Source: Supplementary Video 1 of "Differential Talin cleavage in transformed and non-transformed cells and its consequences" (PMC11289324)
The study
The authors express talin carrying two fluorescent tags in human cancer lines and in non-transformed human foreskin fibroblasts. They use imaging and photobleaching (FRAP) to study talin, its cutting by the protease calpain, and focal adhesions.

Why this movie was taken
It is a representative dual FRAP recording of an MDA231 cell expressing wild-type GFP-Talin-mCherry (GFP at the N-terminus, mCherry at the C-terminus). Focal adhesions are visualised by tagged talin. In this method the same adhesion is bleached and followed in green and red at once by TIRF microscopy with two cameras (60x objective). The greyscale frame shows two side-by-side views of the same cell region, presumably the two colour channels; which side is which is not labelled. Frames are 100 ms apart, and the printed clock runs from 0.0 to 40.4 s. No scale bar is given. The bleached spot and bleach time are not stated. The movie was matched by file name and frame interval, as the frames carry no cell label.

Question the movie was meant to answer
How does the talin signal in focal adhesions change over time in each channel around photobleaching, and what does the rest of the cell do meanwhile?

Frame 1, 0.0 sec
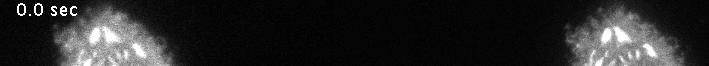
Talin is clustering in the focal adhesions beneath the edge of this MDA231 cell, where it links the matrix to the actin cytoskeleton. From other work, its N-terminal head binds and activates integrin tails at the membrane, while its long rod binds actin and opens under pull to recruit vinculin. Adhesion talin also exchanges with a mobile pool, and calpain can cut the linker between head and rod. Here GFP marks the head end and mCherry the rod end. Bleaching both in one adhesion therefore asks how fast each end is replaced: intact talin should return both signals together, whereas separated fragments could return them at different rates.

At the start no adhesion looks bleached. Both views show the same elongated adhesions, including a large neighbouring pair set back from the margin and converging toward it, with smaller ones deeper in the cell. Their long shape suggests mature adhesions aligned with actin tension, although actin is unlabelled. The shared pattern places both talin ends in the same structures but cannot show that each molecule is intact. Dimmer talin between adhesions, extending into a ragged, finely projecting margin, probably includes the cytosolic and membrane-near pool that could resupply a bleached site. The adhesions look nearly saturated, so small intensity differences may be hidden.

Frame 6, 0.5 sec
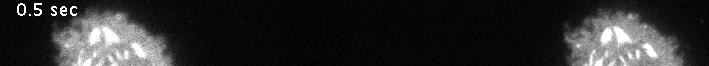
The talin adhesions keep their shape and position over this half second, with no bleached spot yet in either view. A steady outline does not mean the molecules are fixed: talin could be leaving and binding at equal rates, which cannot be seen until one adhesion's fluorophores are destroyed. In other cells, adhesions assemble and disassemble over minutes, so a stable outline is expected here. These frames therefore serve as the pre-bleach baseline, although near-saturation hides changes within the brightest adhesions.

The talin signal itself is not quite level. Dim talin between the adhesions, and the smaller unsaturated adhesions, brighten together by roughly a tenth in both channels, and by more near the far corner. A rise this fast and this widespread is unlikely to be recruitment of talin to adhesions; probably illumination or focus is still settling, so the baseline is slightly uncertain. Otherwise the cytoplasm shows only fine-grained flicker, and the fine projections at the margin waver without net advance or retreat.

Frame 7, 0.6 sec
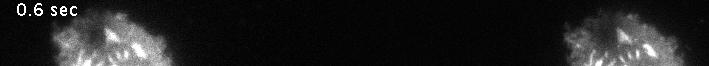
The bleach falls between these two frames: within 100 ms, one adhesion of the converging pair, the member farther from the large flank adhesion, loses its talin signal in both channels. A loss this sudden, in the same place for GFP and mCherry, is laser destruction of fluorophores, not adhesion disassembly, which takes minutes in other cells. The talin and its links to integrin and actin are probably still there, now invisible.

The dark zone spreads past the adhesion to the dim talin around it, out toward the margin. Its partner is also dimmed and narrowed, most on the side facing the spot, so it is partly bleached and not a clean control. Light from the spot's fringe probably did this, while mobile talin bleached during the pulse may widen the dark zone. The flank and deeper adhesions stay bright and the edge holds its shape, leaving unbleached talin to resupply the site. No recovery can be judged yet.

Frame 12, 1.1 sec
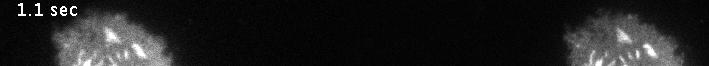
Unbleached talin from the surrounding cytoplasm is now mixing into the bleached region, while the bleached adhesion itself stays invisible. In both channels the dark zone shrinks and fades toward a faint core where the adhesion lies, mostly within the first 200 to 300 ms and more slowly after that. Over the same few hundred milliseconds the dim talin outside the zone loses signal, by about a quarter to a third near the margin toward the flank, partly at once and partly after the pulse. The loss is weaker toward the flank, farther from the bleach. That exchange fits diffusion of unbound talin, with bleached molecules dispersing outward and diluting the bright pool. Fluorophores recovering from a reversible dark state would probably have brought the adhesion back too, and no elongated structure reappears.

The scene thus separates two talin pools: a mobile one that refills in under a second, and a bound one whose replacement must wait for bleached molecules to unbind. In other cells that exchange takes tens of seconds. The partly bleached partner also stays narrowed, and the flank and deeper adhesions keep their shape. Both channels follow this same course, so both tagged ends are present in the mobile pool.

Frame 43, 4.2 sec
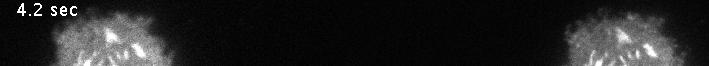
The cell edge now pushes out a small, ragged lobe on the stretch of margin between the converging pair and the flank adhesion. The edge there stays nearly still until about 3.2 seconds, then extends over the next second, in both channels. Dim talin fills the lobe but no adhesion forms in it. Actin-driven protrusion is a likely cause, though a pressure-driven bulge could also move this fast. Because TIRF lights only the layer near the glass, a raised fold settling onto it would look much the same.

The bleached adhesion remains invisible in both channels, while the dim talin around it evens out a little further. This supports the two-pool reading: mobile talin has largely mixed back, but over 3.6 seconds too few bound molecules have been replaced to redraw the adhesion. The flank and deeper adhesions keep their place and shape, so the new protrusion has not visibly disturbed the existing anchorage.

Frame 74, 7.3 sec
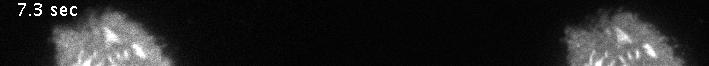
The cell edge is now withdrawing, or lifting off the glass, in two places. The ragged lobe between the converging pair and the flank adhesion is lost first, fading by about 4.7 to 5.2 seconds and leaving a smooth slope. The margin outward of the bleached adhesion then thins more gradually into a notch crossed by faint projections, while talin-containing cytoplasm just beyond the partner adhesion stays and bulges slightly toward the notch. Both views agree, so the edge itself is moving. The lobe had no visible adhesion, and unanchored protrusions commonly retract or fold up as ruffles; leaving the thin TIRF layer would look the same. The notch lies beside the bleached spot, so local photodamage is possible, though fresh bleaching is unlikely this late.

Fluorescent talin begins to collect at the margin-facing end of the bleached adhesion. Averaged over several frames, that end climbs from level with the surrounding cytoplasm near 4 seconds to about a tenth brighter by 7.3, equally in both channels, so bound talin is probably already being replaced. The rest of the adhesion is still darker than its surroundings. The partner, flank and deeper adhesions stay put, so this edge movement proceeds without visible loss of anchorage.

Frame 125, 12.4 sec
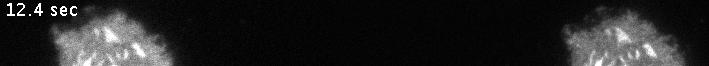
Bound talin at the bleached adhesion is being replaced steadily. Its margin-facing end brightens throughout this interval, from about a tenth to about a third above the surrounding cytoplasm, and stands out as a small streak beside the partner adhesion from about 10 seconds. Coming seconds after a sub-second refill of the mobile pool, this slow return fits bleached talin unbinding and fluorescent talin taking its place. One view looks dimmer, but relative to its own cytoplasm each channel has gained the same amount, so both tagged ends return together as intact talin would. The inner part of the adhesion has barely reached the level of its surroundings, so exchange there is slower or fewer sites bind. The partner's bleached side also regains talin.

The margin stays restless. By 8.2 seconds the bulge beyond the partner has shot out a narrow, talin-containing spike; it shortens by 9.0 and is gone, except for a stub, by 9.8. Actin-driven extension and collapse is likely, but a fold touching down and lifting off the glass remains possible. Faint loops then persist over the notch, probably ruffling membrane, while the far corner thins. The partner, flank and deeper adhesions hold their positions, so these brief edge movements do not visibly disturb the anchorage.

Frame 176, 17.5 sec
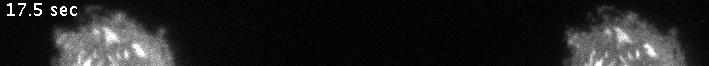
Talin keeps returning to the margin-facing end of the bleached adhesion, which goes from about a third to about half brighter than the surrounding cytoplasm over these five seconds. Both channels gain the same proportion, so head-end and rod-end tags are being replaced at matching rates here. The signal is a compact patch, not a lengthening streak: the inner part of the adhesion only just rises above its surroundings. The patch therefore reports local rebinding, with most of the original length still unfilled. Half-bright patches also mark the far corner, where a small talin spot that had almost faded into the cytoplasm by 12 seconds brightens again in place, probably a small peripheral adhesion gaining talin.

The margin keeps remodelling. The pointed far corner draws in or lifts off the glass by about 15 seconds, leaving a blunter edge. On the slope outward of the flank adhesion, a bulge by 16.6 becomes a narrow, talin-containing projection by 17.5, probably actin-driven or a fold touching down. Faint loops over the notch persist, consistent with ruffling. The partner, flank and deeper adhesions stay in place, so anchorage remains far more stable than the edge.

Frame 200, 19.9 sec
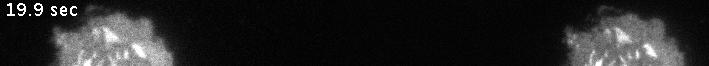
The cell margin now gives up one projection and throws out a broad lobe beside it. The narrow projection outward of the flank adhesion thins, its tip fades by 18.3 seconds, and only a blunt shoulder remains by 18.7. The slope between the partner and flank adhesions then rounds up from about 19.1 and swells abruptly between 19.5 and 19.9, in both channels. Roughly the same stretch bulged near 4 seconds, so this edge protrudes repeatedly.

The last jump covers a good part of an adhesion's length in 0.4 seconds. If these adhesions are the usual few micrometres long, that is faster than actin polymerisation normally pushes an edge, favouring a pressure-driven bleb or a raised fold settling onto the glass. Dim talin fills the lobe evenly, as a mobile pool would, with no adhesion there.

The faint patch at the bleached site persists without clear gain, and the other adhesions stay put.

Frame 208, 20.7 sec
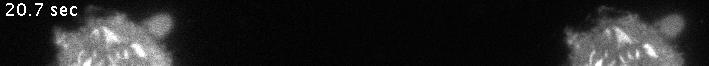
The cell is inflating what is most likely a bleb. The lobe between the partner and flank adhesions rounds up and balloons outward toward the flank side, advancing at a nearly steady pace through 20.7 seconds, by about the flank adhesion's length in 0.8 seconds. From about 20.4 its base narrows to a dimmer neck as the body moves away. A smooth, rounded front on a neck fits cytoplasm pushed by pressure through a local weakness in the cortex or its membrane attachment, and makes actin-driven extension or a settling fold less likely. The growth is quick, since blebs in other cells usually expand for 10 to 30 seconds [PMC4632591]. Neither cortex nor membrane is labelled, so this remains an inference.

Dim talin fills the bleb evenly in both channels, so mobile molecules carrying each tag enter with the cytoplasm. No adhesion appears there, and the bleb may only be resting near the glass.

The partner, flank and deeper adhesions hold still. The patch at the bleached site shows no clear gain, as expected for slow exchange over less than a second.

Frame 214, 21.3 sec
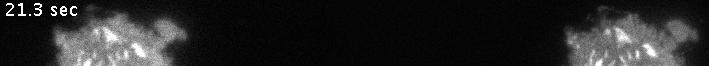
The bleb stops expanding as one smooth sphere and pushes out a second, smaller bud. Until about 21.0 seconds it stays rounded and drifts outward, its dim neck making it look almost detached. By 21.1 its outer side, toward the flank, comes to a point, and by 21.2 to 21.3 this has become a distinct small bud, in both channels. In other blebbing cells, pressure can drive a new bulge where a bleb's young, thin cortex is weak, so a secondary bleb is likely; a small membrane fold touching the glass could look similar.

Meanwhile the dim gap at the base fills on the flank side from about 21.0, leaving a darker notch on the other side. Most likely the neck was always continuous but arched above the TIRF layer and is now settling or widening, so the bleb probably never pinched off.

Talin still fills bleb and bud without clustering. The partner, flank and deeper adhesions hold, and the bleached site shows no clear gain.

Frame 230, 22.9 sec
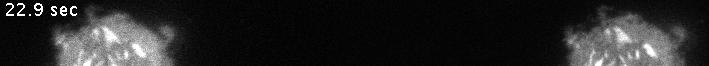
The bleb is now being lost almost as quickly as it formed, in both channels. Its outer bud fades first, nearly gone by 22.4 to 22.6 seconds, while the main bleb shrinks and dims to a small rounded remnant by 22.9. In other cells, blebs retract as actin and myosin rebuild a contractile cortex, usually over tens of seconds or more. Loss within about two seconds of full size, with dimming as well as shrinkage, therefore suggests that much of the bleb is lifting out of the thin TIRF layer; some cytoplasm may also be draining back.

Meanwhile the cell margin behind it, between the partner and flank adhesions, fills outward into a broad, smooth arc, most visibly from about 21.8. Pressure may be pushing cytoplasm along a wider front, or the raised edge may be settling onto the glass. Talin fills this arc without clustering.

The partner, flank and deeper adhesions stay in place, and the faint patch at the bleached site shows no clear gain.

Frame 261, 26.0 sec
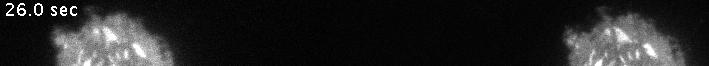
The bleb disappears from the TIRF layer, completing the loss that began near 22 seconds. In both channels its remnant dims almost in place, is barely visible by 23.9 seconds and gone by 24.4. It fades without clearly travelling back into the cell, and a weak diffuse glow lingers outside the flank margin, fading only slowly through 26 seconds. That glow is probably out-of-focus talin in membrane and cytoplasm above the glass, which strengthens the idea that the bleb lifts off, although shrinkage and draining of cytoplasm could contribute.

The broad arc behind it largely remains, so the cell keeps some of its newly filled edge after the bleb is lost. From about 25 seconds its flank side becomes ragged, with faint talin-containing patches beyond the margin, probably small ruffles or blebs. Beside the partner, cytoplasm briefly fills part of the notch around 23.4 to 24.4 seconds, then thins again.

Talin at the margin-facing end of the bleached adhesion gains a little more after several level seconds, by about the same proportion in both channels, so bound talin is still being replaced, more slowly than before. The partner, flank and deeper adhesions stay in place.

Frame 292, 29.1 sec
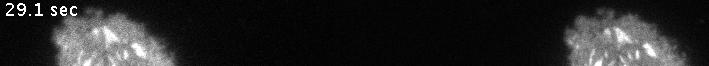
The cell refills the notch beside the bleached adhesion with cytoplasm, in both channels. First the arc beyond the partner swells toward the notch, its front smooth at 27.6 seconds and ragged by 28.1. A second protrusion then rises from the notch floor at about 28.1 and advances outward, leaving a broad lobe with a blunt corner by 29.1. This covers roughly an adhesion's length in about a second, again fast for actin polymerisation alone if adhesions are a few micrometres long. Pressure-driven flow or a raised edge settling onto the glass is more likely, with actin perhaps shaping the ragged rim.

Because this margin can extend again, lasting photodamage becomes a weaker explanation for the notch. Mobile talin carrying each tag fills the lobe without clustering into adhesions.

The patch at the bleached site persists without a gain clear of the flicker, and the partner, flank and deeper adhesions stay in place.

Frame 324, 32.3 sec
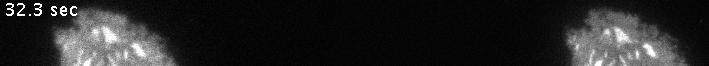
The cell loses one protrusion outward of the bleached adhesion and refills part of the same stretch with another, in both channels. The lobe that filled the notch thins from about 30.2 seconds; a gap opens through it, and its remnant toward the far corner fades by 31.8. It dims in patches rather than retreating as one front, so membrane lifting off the glass probably contributes alongside cytoplasm draining back. Then, between 31.8 and 32.3 seconds, a broad, blunt lobe surges out beyond the bleached site and partner, leaving a new notch on the far-corner side. Slow loss and abrupt refilling fit pressure finding a weak stretch of cortex, or a raised fold settling onto the glass. Faint loops outward of the flank adhesion suggest ruffling there too.

The talin patch at the bleached site stays compact and distinct from the cytoplasm around it even as the edge beyond it thins and refills. It is therefore probably bound talin, slowly replaced, rather than a passing fold. It shows no clear gain here, and the other adhesions hold.

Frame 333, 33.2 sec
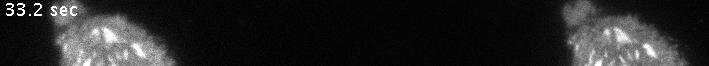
The cell pushes out another probable bleb, this time from the far-corner end of the broad lobe outward of the bleached site. That end sharpens by 32.4 seconds and extends as a narrow column by 32.6. By 32.8 to 32.9 its head is rounding up on a slimmer stalk, and by 33.2 it has swollen toward the far corner, leaving a dim neck. Both views show this, though the head runs out of the recorded field, so its full size is unknown.

Meanwhile the broad lobe beside it draws back into a smooth arc. Its cytoplasm may be flowing into the bleb, which would fit pressure escaping through one weak stretch of cortex, but part of the lobe could instead be lifting off the glass. The first large bleb arose nearer the flank adhesion, so such weakness is not confined to one site.

Dim talin fills the bleb without clustering. The bleached-site patch shows no clear gain, and the other adhesions stay anchored.

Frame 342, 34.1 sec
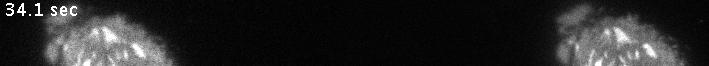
The cell keeps venting pressure at its far-corner end, where the bleb spreads and a second one probably appears. The first bleb extends along and past the corner until about 33.5 seconds, becoming an oblong separated from the cell by a dim gap. From about 33.8 it dims and its outer end shrinks, so cytoplasm is draining back or the bleb is lifting off the glass.

Between 33.8 and 34.0 a rounded, talin-containing patch then appears around the corner, on the side margin away from the flank adhesion, and lengthens along that edge by 34.1, in both channels. Because it appears already separated from the body by a dim gap, it probably bulged above the TIRF layer and then touched down, rather than growing outward along the glass. Cytoplasm displaced from the first bleb could have fed it, but the timing alone does not show this.

Neither bleb gathers talin into adhesions. The bleached-site patch shows no clear gain, and the established adhesions hold beside this rapidly changing edge.

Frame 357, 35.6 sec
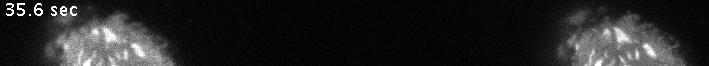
Both far-corner blebs are now being lost from the TIRF layer, in both channels. The first, oblong one dims and shrinks steadily to a small remnant by 35.6 seconds. The side bleb stays broad until about 34.8, then dims while the dark gap at its base widens, leaving a faint, curved outer rim. Simple draining would be expected to pull the bleb back toward the cell. A gap that opens from the base instead suggests its membrane is arching off the glass, perhaps with some cytoplasm returning too. Loss within one to two seconds matches the earlier large bleb and is quick for cortex-driven retraction alone.

A small, bright talin spot at the body margin, just inside this gap, keeps its place throughout. It is probably a peripheral adhesion holding the edge down while membrane beyond it lifts.

On the flank slope the edge becomes more ragged, with short projections, probably small ruffles. The bleached-site patch remains distinct without clear gain, and the partner, flank and deeper adhesions hold.

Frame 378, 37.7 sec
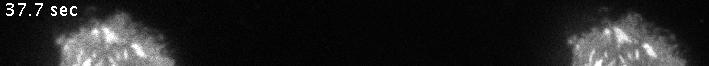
The cell finishes losing both far-corner blebs from the TIRF layer and leaves a compact edge there. In both channels the side bleb's faint rim is almost gone by 36.0 seconds and absent by about 36.3. The oblong bleb's remnant fades more slowly, nearly in place, until little is left by 37.0. A diffuse glow remains beyond the corner, still well above its level before the blebs at 37.7 seconds although no bleb can be seen on the glass. It is probably out-of-focus talin in cytoplasm held above the TIRF layer, so lifting explains the loss better than draining, although some cytoplasm may also return to the cell.

What stays is a small rounded knob of talin-containing cytoplasm at the corner, beside the bright margin spot. It stands out by 36.0 and barely moves afterwards, so this piece of edge probably remains held close to the glass, perhaps by that putative adhesion. No new large bleb appears, suggesting a quieter phase, while the lobe beyond the partner and the flank slope only reshape their ragged rims, probably by ruffling.

The bleached-site patch remains distinct without clear gain, and the other adhesions hold.

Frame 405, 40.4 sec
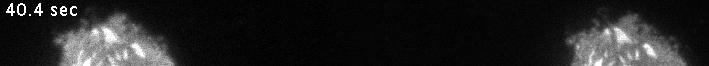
Talin at the bleached adhesion has levelled off, about 40 seconds after the bleach. Its margin-facing end is now some one and a half times as bright as the surrounding cytoplasm in both channels and gains nothing in these last seconds. The inner part of the adhesion is only slightly brighter than its surroundings, so the original elongated shape is just faintly sketched and part of its bound talin has not been replaced on this timescale. How large that part is cannot be read, because the adhesion was saturated before bleaching. The two channels have followed almost the same course, half recovered after roughly 8 seconds, which fits exchange of intact talin but cannot exclude cut fragments that exchange at equal rates. The partner's bleached side has also regained much of its talin.

The edge stays in its quieter phase. The corner knob narrows slightly to a short point, the talin spot beside it dims in place, and the glow beyond the corner keeps fading. Faint loops and patches outward of the bleached site become more ragged from about 39.5 seconds, probably ruffling. No new large bleb forms, and the partner, flank and deeper adhesions stay in place.

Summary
Talin links integrins to actin in the focal adhesions of this MDA231 cell, and adhesion-bound talin exchanges with a mobile pool. Both tagged ends mark the same adhesions at 0.0 s. Between 0.5 and 0.6 s the laser bleaches one adhesion of a converging pair in both channels and partly bleaches its partner. Mobile talin refills the surrounding zone, mostly within 200 to 300 ms, while dim talin elsewhere loses signal. Bound talin returns more slowly: from about 5 s the margin-facing end of the adhesion brightens steadily, and it levels off by about 30 s at some one and a half times the surrounding cytoplasm. The inner part returns only faintly. The partner's bleached side recovers too.

Meanwhile the edge is restless. A small lobe comes and goes around 4 to 5 s, a notch opens by 7.3 s and refills by 29.1 s, a probable bleb inflates from 19.9 s and is lost by 24.4 s, and two more appear at the far corner from 32.6 to 34.1 s and are gone from the glass by about 37 s. The edge then quietens. The large adhesions stay anchored throughout, while a small talin spot at the far corner brightens from about 12 to 33 s and then dims.

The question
The movie answers this largely for one adhesion. Talin signal falls abruptly in both channels at 0.6 s and returns in two phases: fast mixing around the adhesion by 1.1 s, then slow recovery of the adhesion's outer end, half complete about 8 s after the bleach. Relative to the surrounding cytoplasm the two channels follow almost the same curve, so no difference between the two talin ends is detected here. That fits intact talin but does not exclude cut fragments that exchange equally fast. How much talin is immobile cannot be judged, because the adhesion was saturated before bleaching. The flank and deeper adhesions hold their places while the edge protrudes, probably blebs and retracts. The movie's own legend warns that these cells have hyperactive lamellipodia and very diverse recovery, and that their data were left out of the study, so this adhesion should not be taken as typical.

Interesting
First, the edge blebs within seconds while established adhesions barely move, so anchorage seems mechanically insulated from edge pressure. I am confident of the contrast, less so of blebbing: the legend speaks of lamellipodia, and this bleb grew in about a second where other blebs take 10 to 30 s [PMC4632591]. A diffuse glow outlasts the blebs beyond the margin, which suggests that they lift off the glass more than they drain. Imaging membrane and F-actin with combined TIRF and confocal microscopy, with and without myosin inhibition, would test this.

Second, talin fills the protrusions without clustering in them. Integrin activation or matrix contact may be missing, or the protrusions may simply be too short-lived. The absence of visible clusters is fairly sure; the cause is a guess. Membrane and active-integrin markers, with integrin activation by manganese, could separate these.

Third, talin returns mainly to the margin-facing end, not along the original elongated shape, whereas in the study's fibroblast movie bleached adhesions reappear along their length within about 30 s. Exchange could vary along the adhesion, or bleaching could have damaged its inner part. The uneven return is clear in both channels; its cause is a guess. Bleaching different segments, weaker pulses and an unbleached paxillin marker would distinguish them.

